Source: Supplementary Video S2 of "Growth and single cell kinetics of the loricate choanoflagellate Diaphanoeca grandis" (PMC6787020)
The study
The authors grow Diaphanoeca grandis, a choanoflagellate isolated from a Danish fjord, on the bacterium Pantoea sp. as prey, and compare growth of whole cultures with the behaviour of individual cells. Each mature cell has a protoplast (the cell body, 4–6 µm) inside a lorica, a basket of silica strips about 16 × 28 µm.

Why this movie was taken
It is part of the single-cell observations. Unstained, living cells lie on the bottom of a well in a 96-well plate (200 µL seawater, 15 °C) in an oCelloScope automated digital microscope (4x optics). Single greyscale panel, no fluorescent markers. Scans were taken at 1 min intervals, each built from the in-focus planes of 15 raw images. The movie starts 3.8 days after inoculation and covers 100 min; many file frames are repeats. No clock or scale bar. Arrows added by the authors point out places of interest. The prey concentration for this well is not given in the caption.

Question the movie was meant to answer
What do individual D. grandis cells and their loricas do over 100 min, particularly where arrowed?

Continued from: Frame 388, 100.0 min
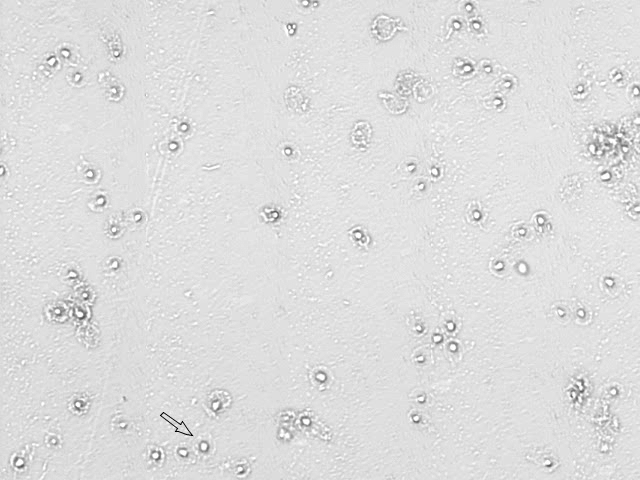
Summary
*D. grandis* is a suspension feeder with its protoplast inside a silica lorica. From other work, its flagellum drives water to a prey-catching collar; neither structure is resolved here. Most loricate cells stayed nearly still for 100 min, but three processes ran among them. First, abandonment: the arrowed protoplast moved off-centre by 19.4 min, straddled the rim near 33 min and was outside by 33.6 min, leaving an intact, empty lorica. A second cell, under the large clump, probably did the same at about 53–57 min. Second, division: four protoplasts split within their loricae, at about 28–30 min (lower right), 29–31 min (clump edge), 41–44 min (above the clump) and 60–62 min (right). In each, one daughter later left naked and the other stayed. Third, lorica assembly: a naked newcomer built a basket at about 26–30 min, and what was probably the arrowed cell built one at about 70–73 min. Naked cells alternated creeping and fast runs without moving their neighbours, so flagellar swimming is likely. Vacated loricae persisted, so the framework outlasts occupancy.

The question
The movie answers most of it. A living protoplast can abandon its lorica: the basket is occupied at 0.0 min, empty with a dense cell outside at 35.1 min, and still empty at 100.0 min. A cell that was probably the same one swam naked (59.2 and 68.7 min), was bare at 69.8 min, showed an outline at 70.8 min and kept it to 100.0 min, so renewal came about 37 min after exit and took only minutes. Identity during fast runs is uncertain with one-minute scans, and silica strips are unresolved. Division and release of a daughter are visible in the same field. Feeding is not, and the trigger for leaving is unknown.

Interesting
1. A cell that abandons its lorica without dividing can still rebuild one. It may spend the strip set stored for a daughter: control *D. grandis* cells carry varying strip bundles on the collar (PMC5046948). In the study's other movie, a newborn daughter also roamed naked for about 40 min before assembling within minutes, so the abandoning cell behaves like a daughter. Confidence is moderate. Silica dye pulses before exit, or silicon-free medium, would show whether the new lorica uses old strips, and whether the next division is delayed.

2. Assembly followed settling and rounding in both cells here. Each stopped about a lorica length from a loricate neighbour, so contact seems unnecessary, but nearness might matter. Two cases could be chance, so confidence is low. Compare settling positions with random ones, in sparse wells and beside empty loricae or beads.

3. An off-centre protoplast may forecast abandonment. The first arrowed cell shifted about 14 min before leaving, and a large individual near the second arrow shifted to its rim by 97.4 min. Confidence is low, since that cell's exit was not recorded. Longer recordings at varied prey levels, scoring displacement, exit and division, would test this and whether hunger triggers departure.

